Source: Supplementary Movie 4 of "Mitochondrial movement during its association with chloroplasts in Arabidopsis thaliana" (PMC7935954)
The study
The authors use confocal laser-scanning microscopy to film and track mitochondria in Arabidopsis thaliana leaf mesophyll cells, mostly as isolated protoplasts, and measure how far, how fast and with what changes of direction they move, with and without drugs against the cytoskeleton.

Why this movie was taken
It belongs to the drug tests. The protoplast comes from a transgenic plant whose mitochondria carry the yellow fluorescent protein Citrine (MTS-Citrine, shown green); chlorophyll autofluorescence marks the chloroplasts (magenta). It was treated with oryzalin, which disrupts microtubules (methods: 10 µM for 1 h before imaging); other protoplasts received DMSO as control or cytochalasin B against F-actin. Single panel, one image every 250 ms for about 30 s; the clock at top right gives seconds. Scale bar 10 µm. The coloured lines and numbers are software tracks (MTrackJ) of individual mitochondria laid over the images, not fluorescence. The pinhole was opened wider than usual to follow mitochondria in deeper areas.

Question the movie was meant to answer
How do mitochondria move in a cell treated with a microtubule-disrupting drug, and where in the cell?

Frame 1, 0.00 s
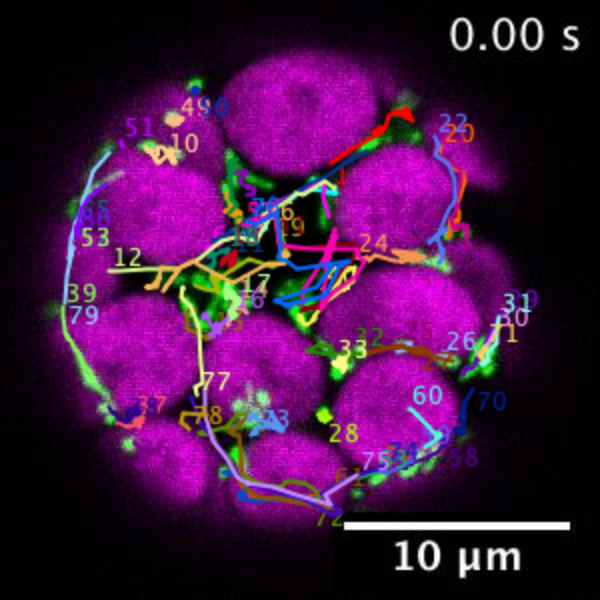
This mesophyll protoplast, a leaf cell stripped of its wall and about 20 µm across, is packed with chloroplasts, so most of its mitochondria lie in the thin cytoplasm left between them. MTS-Citrine marks mitochondria as small dots and short rods, clustered in the junctions where chloroplasts meet, in narrow channels between neighbours and along the cell edge; one bunch lies over the face of the lower central chloroplast. The unlabelled spaces near the centre could be vacuole or cytoplasm without mitochondria. Lying against chloroplasts probably helps the exchange of metabolites, for example in photorespiration.

In other plant cells, myosin XI motors carry mitochondria along F-actin, while microtubules are thought to contribute more to positioning and pausing. Oryzalin binds tubulin and stops it polymerising, so microtubules are lost as they turn over; actin should remain, although in Arabidopsis root hairs 10 µM oryzalin also cleared actin filaments from the inner subapical cytoplasm (PMC2694364). The test is whether directed travel survives. Neither filament system is labelled, so microtubule loss is assumed from the treatment.

At time zero the cell looks intact, with rounded, separate chloroplasts and mitochondria still spread widely. One frame cannot show motion, but the tracks are already drawn in full and preview it: long arcs at the periphery, straight and sharply turning runs through the central gap, and tight knots beside chloroplasts. This suggests that some mitochondria travel far while others mostly wiggle in place.

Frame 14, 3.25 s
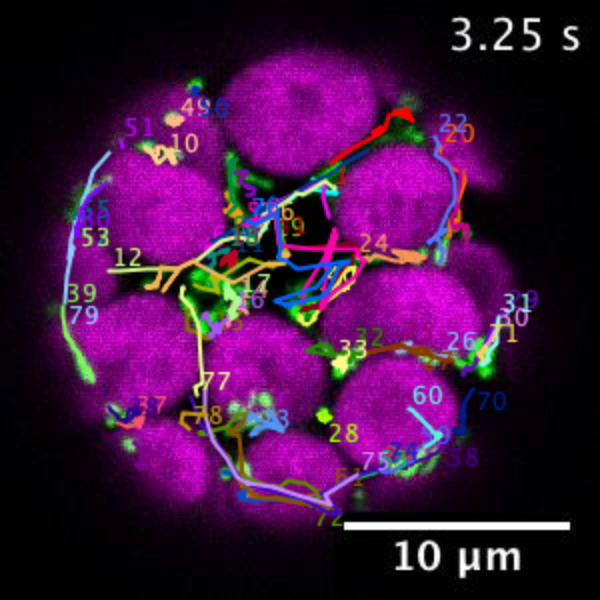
Mitochondria bordering the central gap begin directed runs while most others jiggle in place, so traffic in this oryzalin-treated cell is selective rather than a bulk flow. The chloroplasts hardly shift, so the changes come from the mitochondria and not from cell drift. A rod in the upper channel sits still for about 2 s, then slides roughly 2 µm to the channel mouth in little more than a second. A start from rest to about 1.5 µm/s, along one line, favours motor transport over diffusion; myosin on surviving actin is the likely driver, though neither is labelled.

A second rod leaves the group at the junction below the gap and enters the right channel, between the upper right and right chloroplasts, covering about 1.8 µm in 2.5 s. The mitochondrion lying on the gap-facing side of the upper right chloroplast slides up that plastid toward the same channel mouth and blurs, so it probably moves out of focus rather than disappearing. The bunch over the lower central chloroplast jiggles but stays together, perhaps tethered to the plastid or to its neighbours.

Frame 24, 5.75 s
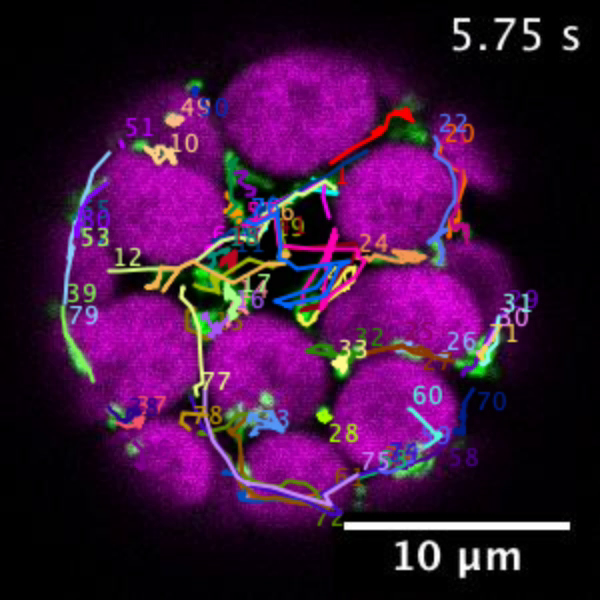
The mitochondrion that reached the mouth of the upper channel now crosses the central gap, so directed transport continues under oryzalin. It stretches into a rod about 3 µm long and its front advances at about 0.7 µm/s toward the mitochondria on the gap's left side, nearly touching them by 5.75 s. A straight crossing of an apparently empty space shows that mitochondria-bearing cytoplasm spans this part of the gap, as a strand or a thin layer. Behind it, Citrine that had blurred beside the upper right chloroplast sharpens again at the mouth, as if a second mitochondrion is following.

From the junction below the gap, a thin mitochondrion extends about 2 µm up into the space while its base stays in the group, which suggests pulling at one end and anchorage at the other. The rod in the right channel meets the mitochondria already there. Along the lower left margin a rod creeps upward at only about 0.2 µm/s, slow enough for weak pulling or passive jostling. Since the chloroplasts stay still, bulk streaming is not carrying organelles through this plane.

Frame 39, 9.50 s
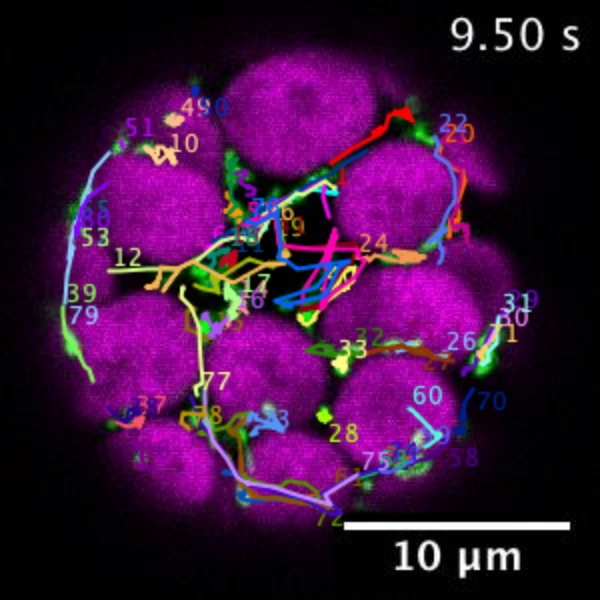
Mitochondria pass through the upper channel one behind another. The first rod reaches the left side of the central gap by about 6.5-7 s and its rear end follows. A second waits as a spot at the channel mouth until about 6.5 s, then crosses at roughly 0.5 µm/s, and a third, drawn-out one emerges from deeper in the channel at about 9 s. Successive runs along one line suggest a shared track, probably actin with myosin, rather than independent drifting.

The bunch over the lower central chloroplast breaks up: between about 7 and 9.5 s most members slide off its lower edge into the lower left channel, leaving one mitochondrion on the plastid. That bunch was therefore only temporarily held. Others appear in the passage along the plastid's left side and move down to join them.

Movement at the margin is slower. The lower left mitochondrion is about 1 µm further up the edge, about 0.3 µm/s, and one at the upper left lies about 1 µm nearer the cell edge. At the lower right, a mitochondrion moves out of the marginal cluster onto the chloroplast, so it need not have come from another depth. The chloroplasts stay put.

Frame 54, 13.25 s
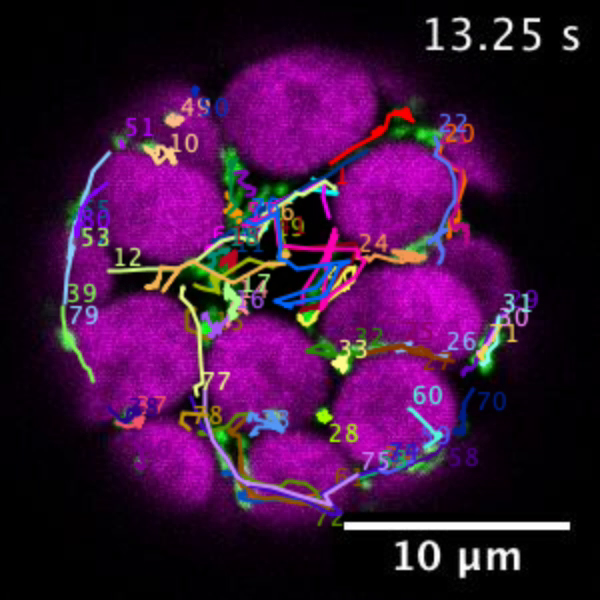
The mitochondria that came through the upper channel are drawn together on the left side of the central gap. Their trailing end leaves the channel mouth and crosses about 2 µm between 10 and 12 s, about 1 µm/s, so that a line of rods becomes a compact bunch and the channel behind it empties. The bunch then holds its place until 13.25 s. This looks like the end of directed runs at a common stopping site, perhaps where actin tracks meet, with myosin the likely motor. From about 12.75 s a faint new streak enters the channel from the upper right cluster.

In the lower left channel, mitochondria that came off the lower central chloroplast line up as two parallel strings and slide down toward the cell margin at about 0.4-0.5 µm/s, while a single spot stays on the plastid. Mitochondria in the right channel draw together into one bundle. With the chloroplasts still, separate routes carry separate groups at different speeds. Movement evidently persists after oryzalin; whether its pausing is altered cannot be judged from this cell alone.

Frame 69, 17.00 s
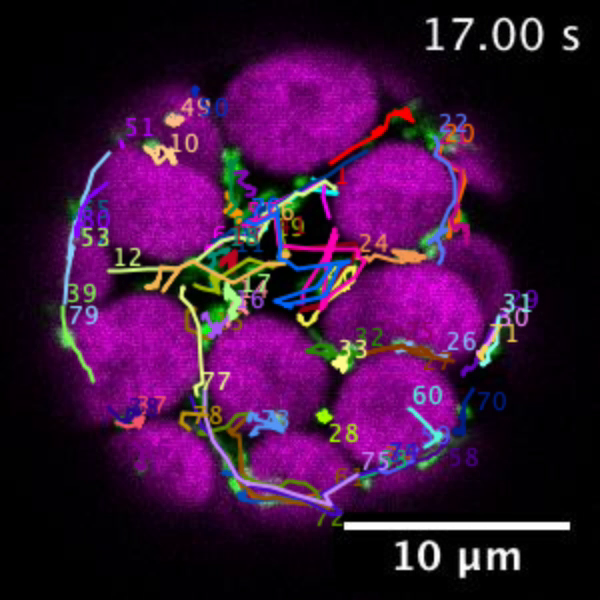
A second wave of mitochondria moves in through the upper channel. The rod drawn out of the upper right cluster is wholly in the channel by 13.75 s, leaves its mouth around 15-15.5 s and joins the bunch on the left of the central gap by about 16.75 s, covering roughly 3 µm in 2.75 s, or 1.1 µm/s. One mitochondrion first moves out from the bunch toward the mouth, meets the incoming rod by 15 s and returns with it, so this route is used in both directions. That could mean actin of mixed polarity, or coupling between the two mitochondria.

Two more groups around the gap start to move. One mitochondrion leaves the left side after about 15 s and advances more than 1 µm into the open space. The group at the junction below the gap slides about 2 µm along the right chloroplast toward the right channel at about 0.5 µm/s, so its long stay there was a pause and not permanent tethering. The lower left strings curve around the cell margin under the bottom chloroplast. The chloroplasts remain in place, so stop-and-go mobility persists under oryzalin.

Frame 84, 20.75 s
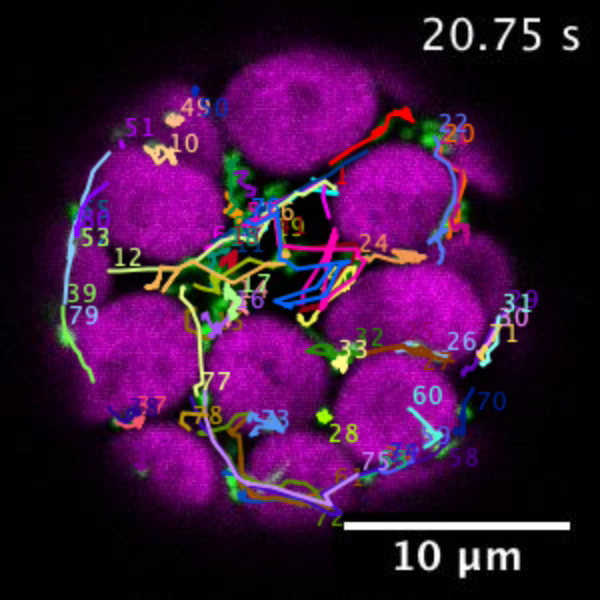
Mitochondria meet in the middle of the central gap. The one that left the left side stops near the centre at about 17.75 s. From the right, a rod is drawn out of the group beside the right chloroplast, bends, detaches at about 19.75 s and joins it, so by 20.25 s a pair sits in the open space. Arrival from both sides, with a halt at the same place, suggests crossing cytoplasmic strands or a thin layer with several actin tracks rather than vacuole there.

The bunch on the left of the gap sends a thin extension about 2 µm back toward the upper channel at about 18-18.75 s, which then thins and is gone by 19.25 s while a compact loop remains in the bunch. A brief pull followed by recoil would fit; a separate faint spot deeper in the channel hardly takes part.

The bundle in the right channel slides outward around the upper right chloroplast at roughly 0.35 µm/s, so it has moved away from the gap rather than faded. The strings from the lower left channel now spread over the bottom chloroplast. The chloroplasts stay still, so this remains selective movement, not streaming.

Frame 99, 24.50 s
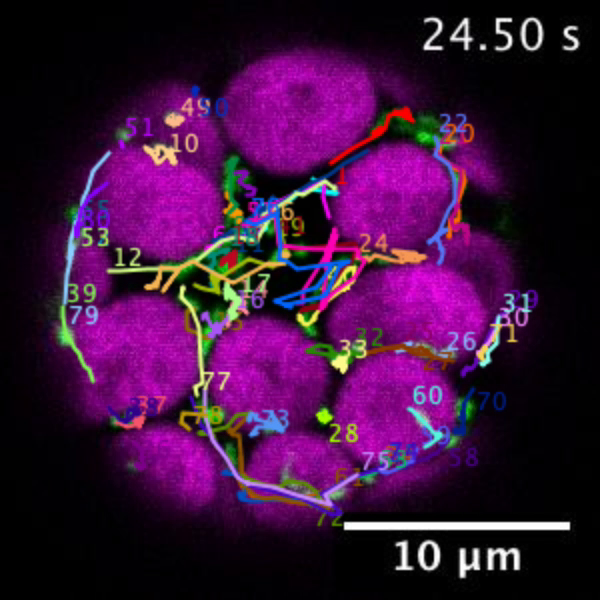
Mitochondria keep using the open central gap as a crossing. The pair at its centre rearranges, one member moving about 1 µm toward the top of the gap by 23.75 s, and a third leaves the group beside the right chloroplast after 23 s and reaches the others within about a second, at roughly 1 µm/s. Meanwhile the rod at the upper left of the gap stretches toward the upper channel from about 21.5 s, grows faint and is lost by 23 s, probably by moving in depth; it is not the source of those in the centre, which were already there.

The bundle from the right channel rounds the outer side of the upper right chloroplast, thins into a rod and approaches the upper right cluster by 24.5 s, at about 0.6 µm/s. This connects two groups that had looked separate. From the junction below the gap, another rod crosses to the gap's edge and joins the group beside the right chloroplast.

In the lower left channel, the bright mitochondrion near the margin dims out of this plane by 22 s, another heads down toward it, and mitochondria at the left of the gap begin to stretch downward into the passage. The chloroplasts remain still; the motor is probably myosin on remaining actin.

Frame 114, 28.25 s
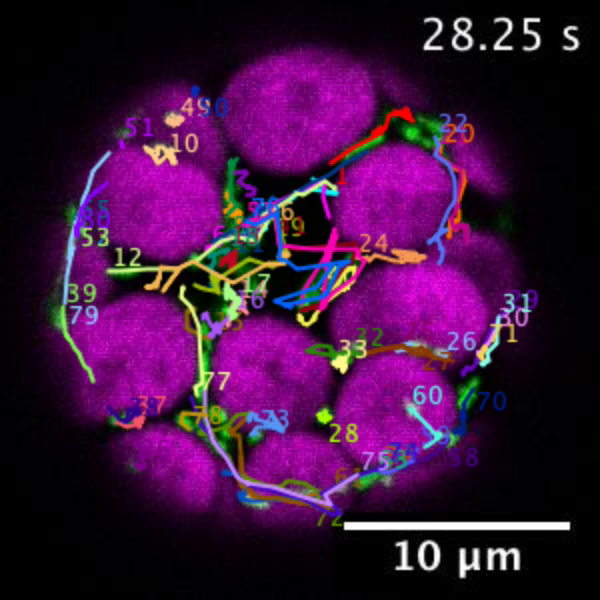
Mitochondria leave the central gap by several routes. Those at its centre run back to the group on the left, covering about 1.4 µm in one second near 25-25.75 s, and line up beside a long rod there by about 26.75 s. Together with the crossings from the right, this means mitochondria traverse the gap and do not merely hover in it.

From the left group, a mitochondrion extends down the lower left channel, its lower end reaching the cluster below by about 25.5 s, and by 27 s it lies along the passage as a separate rod. The traffic here is downward from the gap. Another rod moves about 2 µm outward along the passage left of the gap, most of it between 25 and 26 s. Departures in different directions within seconds fit individual mitochondria engaging different actin tracks, and argue against a common flow.

Over the bottom chloroplast, a bent mitochondrion straightens along the lower edge and meets the spot at its right end by about 26.75 s, linking these sites by a continuous path. A new rod is drawn out of the upper right cluster from about 27 s and enters the upper channel at about 1 µm/s. The chloroplasts remain in place.

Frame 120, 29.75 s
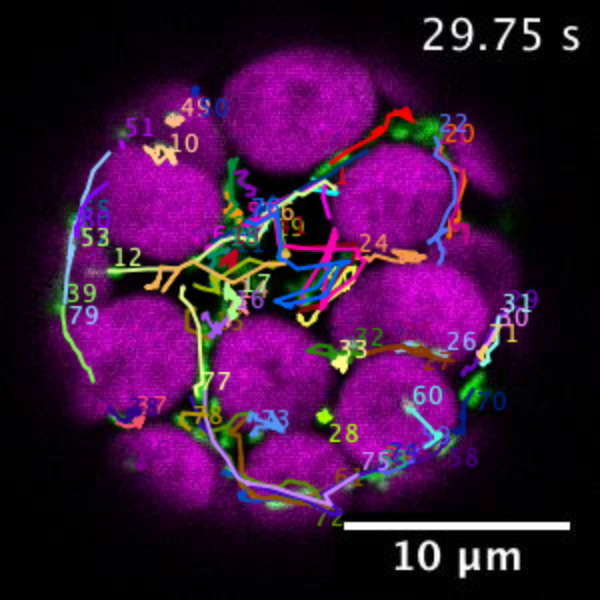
A mitochondrion makes another directed run through the upper channel as the recording ends. The rod from the upper right cluster advances about 1.6 µm toward the central gap at roughly 1.1 µm/s, keeping its length, and is still moving in the last frames; no pause is seen. It follows the same line and direction as the earlier inward runs, which fits myosin-driven travel along a lasting actin track.

In the lower left, a mitochondrion is drawn out of the cluster toward the cell margin, which thins the cluster. At the left edge, the spot that had been parked for many seconds moves about 1 µm up the margin and meets the end of a thin process from above. The marginal mitochondria at the lower right move slightly outward and up. The chloroplasts remain still.

Over these 30 s, mitochondria made repeated runs of 2 µm or more through the channels, around chloroplasts and across the central gap, with pauses and smaller movements between them. Such motion evidently does not require an intact microtubule array, if oryzalin worked as expected; whether speed or pausing changed needs the DMSO control.

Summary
Mitochondria in this oryzalin-treated protoplast travel by stop-and-go runs through the thin cytoplasm around tightly packed, almost motionless chloroplasts. In the upper channel a rod rests for 2 s, then runs to the mouth and crosses the central gap by about 7 s; others follow and bunch on the gap's left side by 12 s. A second rod makes the same trip at 13-17 s and a third is under way at 27-29.75 s, each at about 1 µm/s, with peaks near 1.5 µm/s. From 15 s mitochondria also enter the middle of the gap from left and right, pause there, and by 27 s join the left group. The bunch over the lower central chloroplast slides into the lower left channel at 7-9.5 s, and its mitochondria move on around the margin. The right channel's bundle rounds the upper right chloroplast at 0.3-0.6 µm/s. Others, including single spots between chloroplasts, stay near their stations. Chloroplasts shift by no more than about a quarter of a micrometre, so bulk streaming is not evident.

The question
The movie shows that long directed runs continue after oryzalin, mostly in interchloroplast channels, across the central gap and around plastids, with slower movement along the margin. The speeds are within or close to the mean 0.6-1.5 µm/s reported for organelles, mitochondria included, in Nicotiana benthamiana (PMC4591342). The companion movies, one cell each, point the same way: after 16 s the mitochondrial pattern still correlates with itself at about 0.28 here, 0.50 in an untreated protoplast, 0.95 with cytochalasin B and 0.98 in a fixed cell. Rearrangement thus persisted with oryzalin and nearly stopped with the actin drug. Microtubules are not visible, so their loss is assumed, and single unmatched cells cannot show whether oryzalin changed speed or pausing. In Arabidopsis root hairs, oryzalin made mitochondria pause more often and also altered actin (PMC2694364), so any pausing effect could be indirect.

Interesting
First, the upper channel carries mitochondria inward in three separate waves, with shorter outward excursions at 13.5-14 and 18-18.75 s. One lasting actin bundle with a preferred polarity, plus recoil or minor opposite filaments, could explain the bias. I am confident of the directions, less of the cause. Label actin, photoconvert single mitochondria and test myosin XI mutants.

Second, mitochondria cross an apparently empty central gap and halt at its middle. Cytoplasmic strands meeting there, or a thin cortical layer over vacuole, would both fit, and either would link opposite chloroplast groups. I am confident of the crossings, unsure of the structure; tonoplast and cytosolic markers in fast z-stacks would decide.

Third, groups that look like fixed stations exchange members: the bunch on the lower central chloroplast dissolved, the right channel's bundle reached the upper right cluster, and some mitochondria stretched to several micrometres between groups. Stations may be temporary tethers to chloroplasts released when a motor engages. Confidence is moderate, because crowding can swap identities; longer recordings with and without oryzalin would show whether microtubules set how long mitochondria stay.

